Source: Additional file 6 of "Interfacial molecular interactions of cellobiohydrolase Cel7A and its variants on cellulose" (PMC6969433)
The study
The authors image single molecules of the fungal cellulase Cel7A (Trichoderma reesei) on cellulose and measure how long each stays bound. They compare wild-type enzyme, the mutant E212Q (active-site change that cuts catalytic efficiency about 2000-fold), and the catalytic domain of each without linker and cellulose-binding module.

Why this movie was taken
It is one of two movies of full-length (intact) E212Q. No cells are present: purified enzyme in oxygen-scavenging buffer (slows dye bleaching and blinking) lies over acid-treated algal cellulose fibrils settled on hydrophobic, BSA-treated glass. Total internal reflection fluorescence shows only molecules within about 100 nm of the glass. White spots are Cy5 dye on the enzyme; the cellulose has no colour channel of its own here. Single panel, 66 × 66 µm, no scale bar or clock. Taken at 1 frame per second, playback 20 per second; 2500 frames, about 42 min, though many frames in this file look repeated.

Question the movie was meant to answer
Where on the surface does the mutant enzyme bind, how long do molecules stay, and do they move?

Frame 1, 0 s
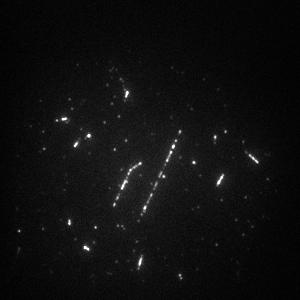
Cel7A normally degrades cellulose from the reducing end of a chain: its carbohydrate-binding module holds the crystal surface while the catalytic domain threads one chain into its tunnel, cuts off cellobiose and slides forward. In E212Q the catalytic nucleophile, a glutamate, is replaced by glutamine, so binding and threading should remain possible while cutting, and the processive motion it drives, nearly stops. The movie therefore asks how long the enzyme stays bound, and whether it moves, when hydrolysis is almost removed.

At this first time point E212Q is already bound and strongly concentrated on cellulose. Enzyme molecules line up along one straight fibril about 20 µm long and a shorter bent one, and crowd onto rods a few micrometres long that are probably fibril fragments. Along the long fibrils the enzyme sits at many points over the whole length, not just at the tips, so binding does not require the fibril's end. The uneven beading suggests that the brightest spots hold several molecules within one optical spot. Fainter isolated spots between fibrils may be single enzymes on the blocked glass or on tiny cellulose pieces. Fewer spots toward the margins may simply reflect weaker illumination. One frame cannot yet show residence time or movement.

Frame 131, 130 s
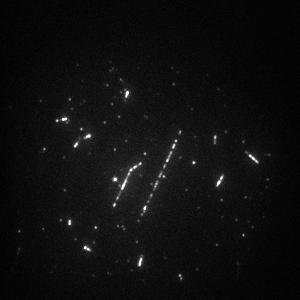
Over these two minutes E212Q stays largely where it was. Both long fibrils and the rods keep their enzyme coat, and many isolated molecules between them remain at the same points, so some bindings probably last beyond 130 s, unless a lost molecule is replaced at the same site. Against that stable background there is slow exchange, with gains and losses roughly balanced: a molecule binds off the upper end of the bent fibril at about 15 s and stays, and several isolated spots vanish or fade, through release or dye bleaching.

The clearest change lies about 2 µm beside the bent fibril. Nothing is there until a spot lands at about 30 s; within 10 s it is as bright as several single molecules, and it keeps brightening unevenly without moving. Several enzymes are probably involved, either gathering one after another, perhaps on a cellulose scrap, or as an aggregate settling closer to the glass.

No isolated spot clearly travels, but stillness alone does not prove stalled hydrolysis. In other work most wild-type Cel7A molecules also sat still, and the runs of the moving minority averaged only about 39 nm (PMC8390518), too short to see by eye here. The beading along fibrils changes slightly, which binding and loss can explain without sliding.

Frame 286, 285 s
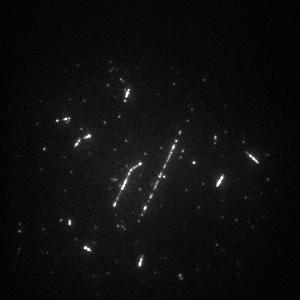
E212Q keeps exchanging slowly on cellulose that is not visibly being consumed. Enzyme still marks the same ends and bend of both long fibrils, and several beads stay in place, as does the isolated bright spot to the right of the straight fibril. These sites are occupied for at least 155 s, although replacement could hide some turnover.

The bright cluster beside the bent fibril flickers strongly, then loses about half its signal within 5 s near 270 s, leaving a remnant no brighter than one or two molecules. Joint release, or a piece of the cluster lifting out of the illuminated layer, fits this better than molecules leaving one by one.

The lower of the two neighbouring rods at left loses its outer bead within seconds near 170 s, while the upper rod gains enzyme about 40 s later. Nothing is seen passing between them, so separate loss and binding are simpler than transfer.

Single molecules also arrive and stay: one beside the upper straight fibril at about 150 s, and another at about 170 s some 2 µm beyond its upper tip and nearly in line with it, perhaps on uncoated cellulose that continues the fibril. Nothing clearly travels.

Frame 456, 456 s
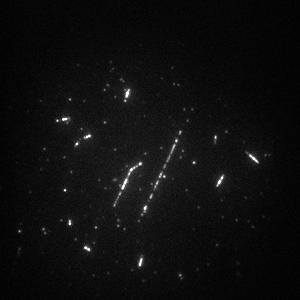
E212Q continues to turn over site by site while most of its cellulose coat stays in place. The clearest loss is at the lower end of the bent fibril, where the bright tip bead drops to about half within 5 s near 370 s. So sharp a step suggests that only one or two labelled enzymes left or bleached. No comparable bead appears farther along, which argues against sliding, and the remaining enzyme still marks the same tip, so the fibril has not visibly shortened. Just below the bend, another bead steps down at about 455 s.

The lower of the two neighbouring rods at left briefly regained some enzyme on its outer part and loses it again by about 340 s, leaving mainly one bead. An isolated molecule well to the left of the straight fibril's upper part disappears in one step around the same time. Left of the bent fibril, one site rises and falls repeatedly, brightest near 455 s, without going fully dark; blinking of several dyes, or rebinding at one site, fits this.

The isolated bright spot right of the straight fibril has now stayed put for over seven minutes, consistent with a stalled enzyme, though same-site replacement or nonspecific attachment to glass remains possible.

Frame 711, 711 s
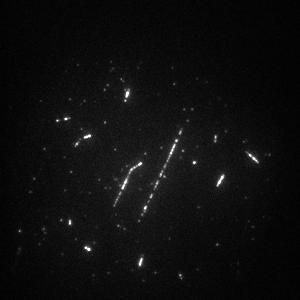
E212Q gains and loses enzyme at separate sites while the cellulose stays coated end to end. The clearest gain on the straight fibril is a stretch about 4 to 6 µm below its upper tip, which brightens from about 500 s, including a sharp step near 550 s, and remains bright. Several enzymes probably bind along this stretch, away from the tip. At the tip itself the coat extends by about 0.8 µm at about 650 s. The outer site fills in a single step while the neighbouring bead keeps its enzyme, so a molecule binding there explains it and a slide from the old tip does not.

Losses are often abrupt. The leftmost rod loses several molecules' worth of signal within 5 s at about 470 s. The spot beside the middle of the straight fibril drops by about one molecule's brightness at about 680 s and stays dimmer. Each could be release or bleaching. The isolated spot left of the bent fibril flickers down from its earlier peak but does not vanish.

The long-lived spot right of the straight fibril brightens by about one molecule near 635 s without moving. Another enzyme probably joined it, which would fit a tiny cellulose piece or an aggregate better than one stalled molecule.

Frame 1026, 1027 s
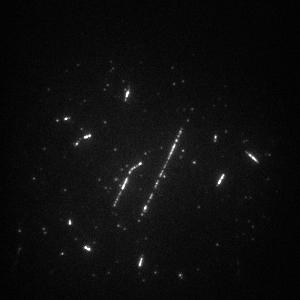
E212Q still coats both fibrils end to end after 17 minutes, with exchange confined to individual sites. At the bend of the shorter fibril, enzyme present at 763 s thins from about 800 s and is sparse by 869 s, while most of the arm below keeps its dense stretch; another bead just below the bend is lost at about 900 s. Release or bleaching explains this better than sliding, since nothing visibly moves away. The top of the straight fibril reaches no farther than at 711 s, and the molecule there stays put, as expected of separate binding.

The long-lived spot right of that fibril dims between about 763 and 816 s and later dims further without moving. Loss of one or more molecules is likely, supporting several enzymes at one site. The spot beside the middle of the straight fibril stays at the lower level it dropped to near 680 s, so that loss was lasting.

Well to the left of the bend, a single molecule goes dark in one step at about 865 s and does not return in this interval, through release or bleaching.

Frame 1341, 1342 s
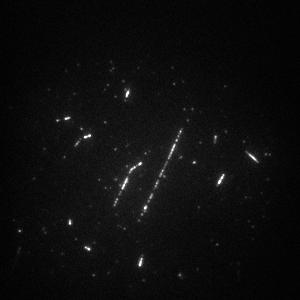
E212Q keeps swapping molecules site by site, and after 22 minutes both long fibrils keep the same ends. Near the lower tip of the bent fibril enzyme is redistributed by separate events. A molecule's worth of signal disappears about 2 µm inside the tip at about 1060 s, and another appears about 0.6 µm inside it at about 1125 s and stays. The tip bead itself does not regain the brightness lost near 370 s. The losses and gains are separated in time and place, so independent release and binding explain them better than sliding.

Some losses end long stays. The molecule beside the upper straight fibril vanishes in one step at about 1105 s, after some 16 minutes in place, and one below the bent fibril goes at about 1270 s after being there since the start. The lower rod of the left-hand pair loses its main bead abruptly near 1255 s but keeps a faint coat. Release and bleaching both remain possible.

Short visits continue alongside these. Near the lower left margin a molecule is lit only from about 1280 to 1300 s. A site left of the upper straight fibril, occupied since about 225 s, instead turns on and off repeatedly, which fits blinking of one molecule better than new visits.

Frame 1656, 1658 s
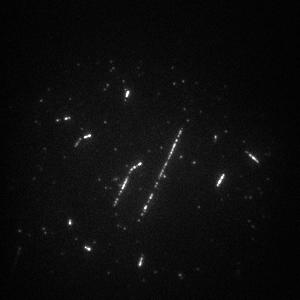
E212Q still occupies both long fibrils to the same ends after nearly 28 minutes, so neither fibril has visibly shortened. In this interval the clearer changes are losses. The short rod near the right side loses a molecule's worth of signal from its lower part in one step at about 1395 s and keeps mainly one bead. The molecule just off the bent fibril's upper end, bound since about 15 s, goes in one step at about 1350 s after some 22 minutes; one of the two neighbours above the straight fibril, present since the start, goes at about 1455 s. Release or bleaching could explain each loss. Such long stays are what a threaded enzyme that cannot cut might show, unless these molecules simply stick to glass or were replaced.

The site right of the small rod at lower left is dark from about 1340 to 1405 s, returns in place, and is lost only at about 1640 s. A dye dark state or rebinding fits that gap. The long-lived site right of the straight fibril flickers and dims overall, still without moving.

Enzyme along the lower half of the straight fibril becomes more gapped, but its main beads hold position, which favours local turnover over sliding.

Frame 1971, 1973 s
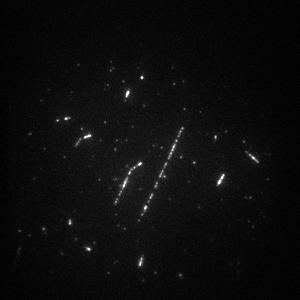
E212Q mostly holds its sites, but a strong new binding event occurs on previously empty surface near the uppermost rod. Nothing is detectable there until about 1895 s; within 15 s the spot is as bright as several molecules, and it then flickers without moving. An enzyme aggregate or enzyme-coated cellulose scrap probably landed, with some of its dyes blinking.

The bent fibril loses enzyme. Its lower tip bead steps down at about 1750 s to a faint remnant, so the brightest enzyme there now sits about 0.6 µm inside the old tip. The lower edge of the dense stretch thins at about 1865 s and a bead on the upper arm dims near 1950 s, while just below the bend enzyme is gained at about 1865 s. The small rod at lower left goes from two beads to mainly one near 1920 s. Release or bleaching fits the losses; the tip change could also mean slight shortening, but faint enzyme still marks the old end.

A discrete bead lights up in one step at the straight fibril's upper tip at about 1925 s. The isolated molecule about 2 µm beyond dims sharply only near 1970 s, some 45 s later, so it did not travel to the tip.

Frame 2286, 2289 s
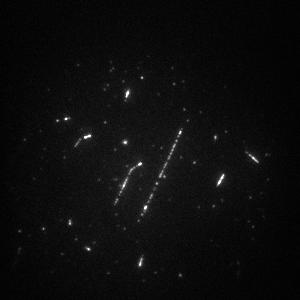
E212Q still coats both long fibrils after 38 minutes, although only faint enzyme marks the bent fibril's lower tip, while another multi-molecule arrival occurs on the surface. Above the bent fibril, where only faint spots lay, a bright, slightly broad cluster reaches full brightness within about 10 s at 2155 to 2165 s and stays put. Such an abrupt gain fits an enzyme aggregate or enzyme-coated cellulose scrap landing better than molecules binding one by one. The earlier arrival near the uppermost rod switches between two brightness levels and ends on the lower one, probably because one of its dyes blinks or is lost.

At the straight fibril's upper end, the extra enzyme at the tip goes in one step at about 2000 s, back to the level before its arrival. A bead about 1 µm inward flares only at about 2265 s, more than four minutes later, so separate loss and binding, or blinking, explain this and a slide does not. The isolated molecule beyond that tip brightens again in place, so its dimming was probably dye behaviour.

A site right of the straight fibril flares at about 2025 s and has faded by 2078 s, a brief visit or blink. Along the bent fibril's upper arm, a bead fades in place, through release or bleaching.

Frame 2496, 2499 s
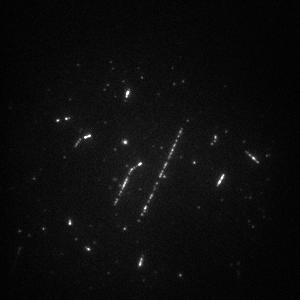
Through almost 42 minutes E212Q keeps exchanging site by site, and enzyme still marks the ends of both long fibrils, though only faintly at the bent fibril's lower tip. No clear shortening is visible at this resolution, consistent with cutting being almost abolished.

Near the straight fibril's upper end, the bead about 1 µm inward returns to its earlier level by about 2300 s and brightens once more, briefly, near 2425 s, in place. That fits blinking or exchange at one site, not a slide. The bright bead near the lower end also loses some signal by 2324 s without shifting.

Residence times remain mixed. A molecule about 4 µm right of the upper tip is bound from about 2290 to 2460 s; another appears beside the short rod farther right near 2355 s and remains. One right of the lower straight fibril, there since about 2115 s, vanishes in one step near 2335 s, and at the same time so does one of the neighbours above the straight fibril, after some 31 minutes in place.

The cluster above the bent fibril stays fixed and bright, as expected of a firmly attached aggregate or scrap. Nothing clearly travels, but bleaching and replacement still limit conclusions about true binding times.

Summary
Wild-type Cel7A binds cellulose, threads a chain and advances as it cuts off cellobiose. In E212Q, binding should survive while cutting, and the motion it powers, nearly stop. At 0 s enzyme already lines two long fibrils and several rods along their lengths. Over 42 minutes the coat stays in place while individual sites gain and lose enzyme, mostly in abrupt steps; signal at the initially bright sites falls by about 30%. The lower tip of the bent fibril loses half its bright bead at about 370 s and more at about 1750 s, ending faint. Brief visits, such as one near the lower left margin at 1280–1300 s, accompany molecules that stay 16 to 31 minutes. Bright multi-molecule objects, probably aggregates or coated cellulose scraps, land beside the bent fibril at 30 s, near the uppermost rod at about 1900 s and above the bent fibril at about 2155 s. Neither fibril clearly shortens. Enzyme at the straight fibril's upper end reaches about 0.8 µm farther from about 650 s on, so the coat marks occupancy rather than the exact cellulose end.

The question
The movie answers this partly. Where is the clearest part: from 0 to 2499 s enzyme concentrates along fibrils and rods, including their middles, with a sparse population elsewhere on cellulose scraps or glass. Residence is mixed, from about 20 s to over 30 minutes. The long stays far exceed the roughly 79 s residence, corrected for bleaching, of Cy5-labelled Cel7A under other conditions (PMC10824242), but some of these molecules may be stuck to glass. Replacement, blinking and bleaching prevent converting occupancy into true binding times. Movement: isolated molecules followed for up to half an hour shift by no more than about 30 nm, and fibril beads keep their positions with no sliding track. Shorter steps on crowded fibrils remain possible. Stillness alone does not separate mutant from wild type, which is also mostly static, with runs averaging about 39 nm (PMC8390518).

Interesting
1. Some stretches stay enzyme-rich throughout, notably the bent fibril below its bend, though its lower edge thins from about 1865 s, and a bead near the straight fibril's lower end. Exposed chain ends or disordered cellulose may favour binding, or several fibrils may overlap. Recurrence is clear, its cause uncertain. Wash off the enzyme, rebind it, and map the same fibrils by atomic force microscopy.

2. The left-hand pair of "rods" may be one kinked fibril. Faint beads bridge them by 456 s, and all positions occupied during the movie together trace one continuous bent line. Unequal binding across a kink could reflect different exposed faces or distance from the glass. Moderately sure; label the cellulose and measure its height.

3. The coat fades slowly. Signal at the initially bright sites ends near 71% here and near 73% in the companion E212Q movie, but near 48% in the wild-type movie over the same time. Single-molecule steps stay similarly bright throughout, so display scaling or focus is not hiding a larger loss. Slower release of a mutant that threads but cannot cut would fit, but illumination, labelling and free enzyme may differ between movies. Low to moderate confidence. Bleach a fibril segment, with and without free enzyme, and follow recovery; vary the exposure to separate bleaching from release.

